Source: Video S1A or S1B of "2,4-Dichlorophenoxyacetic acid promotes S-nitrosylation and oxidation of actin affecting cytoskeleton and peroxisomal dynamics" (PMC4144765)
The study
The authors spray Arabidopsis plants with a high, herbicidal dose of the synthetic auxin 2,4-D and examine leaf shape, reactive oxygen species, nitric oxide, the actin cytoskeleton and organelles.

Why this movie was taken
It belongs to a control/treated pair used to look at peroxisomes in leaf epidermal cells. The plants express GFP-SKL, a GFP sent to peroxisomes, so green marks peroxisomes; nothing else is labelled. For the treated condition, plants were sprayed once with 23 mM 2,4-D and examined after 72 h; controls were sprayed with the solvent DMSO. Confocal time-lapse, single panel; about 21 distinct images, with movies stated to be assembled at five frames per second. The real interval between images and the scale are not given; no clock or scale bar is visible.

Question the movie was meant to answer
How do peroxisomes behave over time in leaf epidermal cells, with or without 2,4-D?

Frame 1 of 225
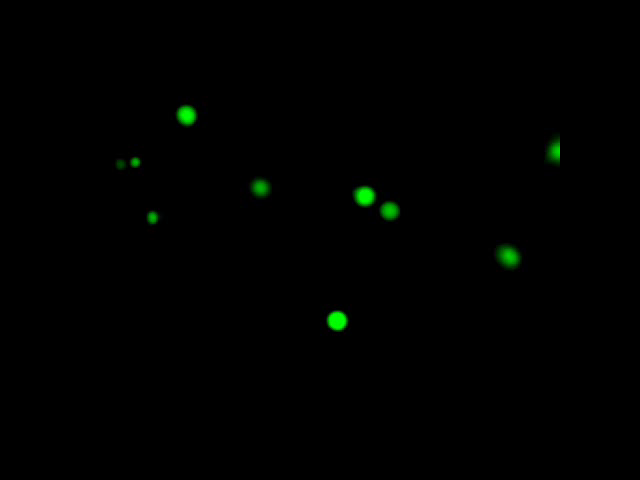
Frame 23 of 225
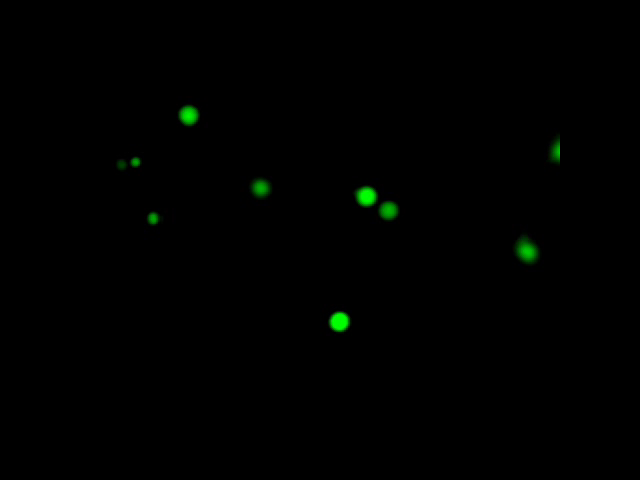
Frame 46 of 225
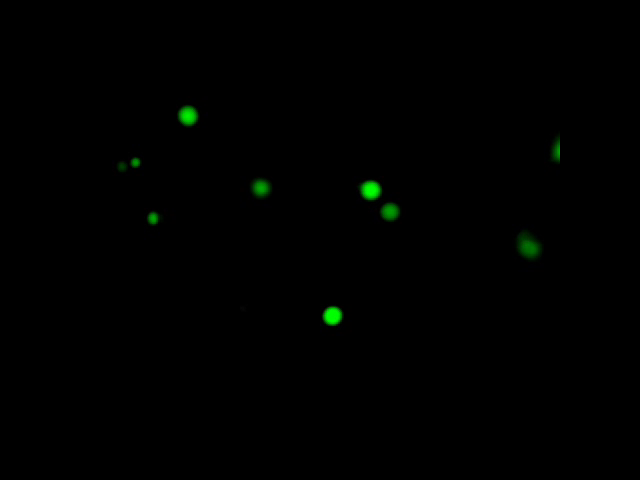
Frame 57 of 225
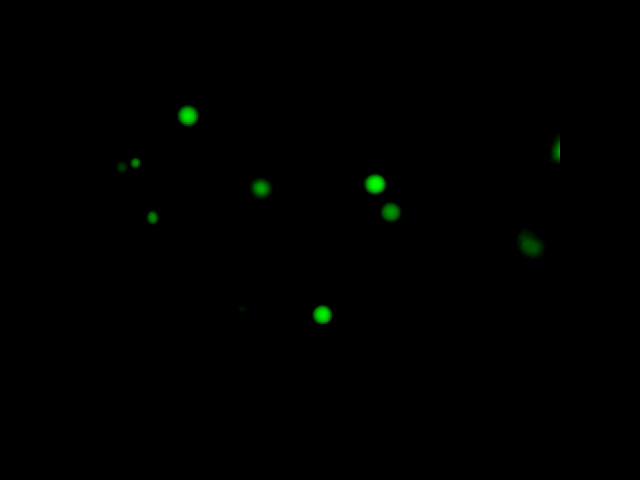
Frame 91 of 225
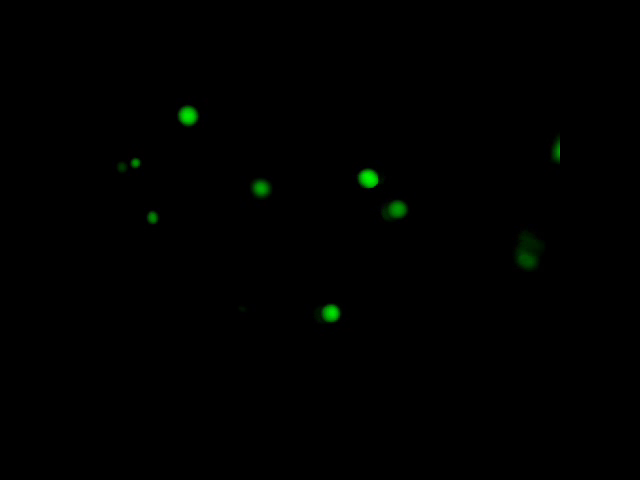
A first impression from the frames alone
Peroxisome movement seems to build up during the recording, as organelles join one after another. Seen: early on only the oval traveller makes large steps. The top bright peroxisome, the close pair, the mid-left one and the isolated one shift by about a tenth of a diameter or less up to frame 23. From frame 46 the isolated one and the bright pair member take steps of about a third to half a diameter. The small runner starts by frame 128. The isolated and mid-left peroxisomes jump roughly 0.9 to 1.3 diameters by frame 147, and the bright pair member and the long-static top one jump more than a diameter at frame 207. The oval traveller is the exception, since it starts early and fades. Known: cytoplasmic streaming in plants can respond to light, wounding and mounting. Inference: organelles may be released or motors engaged progressively, perhaps as the leaf recovers from mounting or responds to the laser. If so, a speed taken from the early part alone, as in the earlier comparison with the companion movie, would partly measure a time-dependent state rather than treatment. Selective image refreshing later in the file can hide small steps but should not invent large ones; unequal acquisition intervals could produce the trend.

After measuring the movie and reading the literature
Apparent late rise in peroxisome movement is unproven
In this leaf-cell movie some peroxisomes make larger jumps later on, but from the seventh image the file refreshes only parts of the picture, so the growth in step size cannot be read directly, and nine organelles in one field are too few to tell a general speeding-up from ordinary stop-and-go movement.

The claim of a general build-up cannot be settled here. The one fair comparison, net displacement over equal windows, does not reach significance, and with nine organelles it would detect a true doubling only 21% of the time. Acquisition intervals cannot be checked, because no timestamps exist.

Peroxisomes ride actin in bursts, so a few organelles watched over twenty images can seem to wake up in turn. The reader's steps are broadly right: all 12 steps of 12 px or more, in 6 of 9 objects, come after image 6, and 7 of 9 objects first shift by more than 5 px at staggered times. But 3 of 9 were already taking 7-11 px steps by frame 57, and the oval and mid-left show no later movement after frames 113 and 181.

The record changes part-way. In images 2-6, 72-82% of signal pixels change at each new image; from image 7 only 13-54% do, and organelles freeze while others update. The same-marker companion is refreshed throughout. Ghosts survive the re-encoding at frame 181. Small steps vanish late, so late step sizes cannot be compared with early ones.

Does this explain the jumps? Partly. Ten of 12 follow two to seven intervals since the last refresh, and spread over those intervals they would be 4-9 px, under the early maximum of 10.6. That spreading is assumed. Against it, 12 of 15 smaller late moves also follow freezes, the count above the early maximum varies from 1 to 5 of 12 with definition, and imposing similar refreshing on the companion hardly raised the share of large moves (0.067 to 0.083). The relocations are real; their timing is lost.

Net displacement rises from 6.8 to about 11 px per five intervals (p 0.30-0.36), and in 6 of 9 objects between halves (p 0.07-0.10; leave-one-out 0.039-0.148). Path per interval is 1.84 then 2.69 px (p 0.19-0.25). None of three other movies shows a convincing peroxisome rise, although mitochondria in file002 speed up modestly and file004 has a sub-pixel upward trend.

Mounting recovery or laser response is untested: neither was varied. The paper plots only means without a time axis, from separate series. The nearest opened paper, PMC13012880, reports epidermal peroxisome speed trending upwards over an imaging session, so a rise is plausible. Timestamped raw stacks from several leaves would decide.

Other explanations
1. Genuine time-dependent rise, about 22%. For: 6 of 9 objects gain 2 px or more between halves; p 0.07-0.10; leaving out the oval gives p 0.039; late path per interval is 1.46 times early; 7 of 9 staggered onsets; file002 mitochondria speed up slightly. Against: 3 of 9 do not gain; removing the top, mid-left, runner or isolated object gives p 0.148; one field, not independent; 0 of 3 other movies convincing for peroxisomes. Non-significance here is weak evidence: a true doubling would be found 21% of the time. Mounting recovery, laser or light as causes: untested, nothing was varied.
2. Longer late intervals or dropped images, about 12%. Cannot be tested: no timestamps; Methods say only 20 frames, and 20 are present.
3. Focus or cell drift, about 3%. At image 14 mid-left, isolated and edge objects shift down (17, 26, 3 px), but the top one does not.
4. Identity swap after a freeze, about 3%. The top organelle's jump keeps a similar area (398, 430 px) and peak (233, 205).

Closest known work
PMC13012880 (opened; passages only) is nearest: Arabidopsis leaf-epidermal peroxisome velocity 'trends upwards' in treated and untreated plants over imaging up to an hour after a photorespiration-inducing treatment. Same organelle, tissue and direction; differs in timescale and large sample. Left as new would be only a rise within one short series in one mounted slice, which is not established. PMC2435237 (opened): touching the epidermis gathers peroxisomes beneath the needle after about 5 min; before it most were highly mobile; a focused response. PMC7154820 (abstract only): red light induces streaming in Vallisneria. PMC7935954 (abstract only): mitochondria show wiggling and directional movement.

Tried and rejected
'Compression invents the large jumps' rejected as a full explanation: simulated discs and the refreshed companion did not produce enough. 'Large jumps specifically follow freezes' rejected: 10 of 12 against 12 of 15 for smaller moves. My first reading that non-significance counts strongly against a rise was withdrawn after the power test. Nearest-peak linking of blue peroxisomes broke on noisy plateaus and was replaced. Ghost trails rejected as biology. Rigid drift rejected. Early dimming (signal 371 to 262) could be bleaching or focus; not pursued.

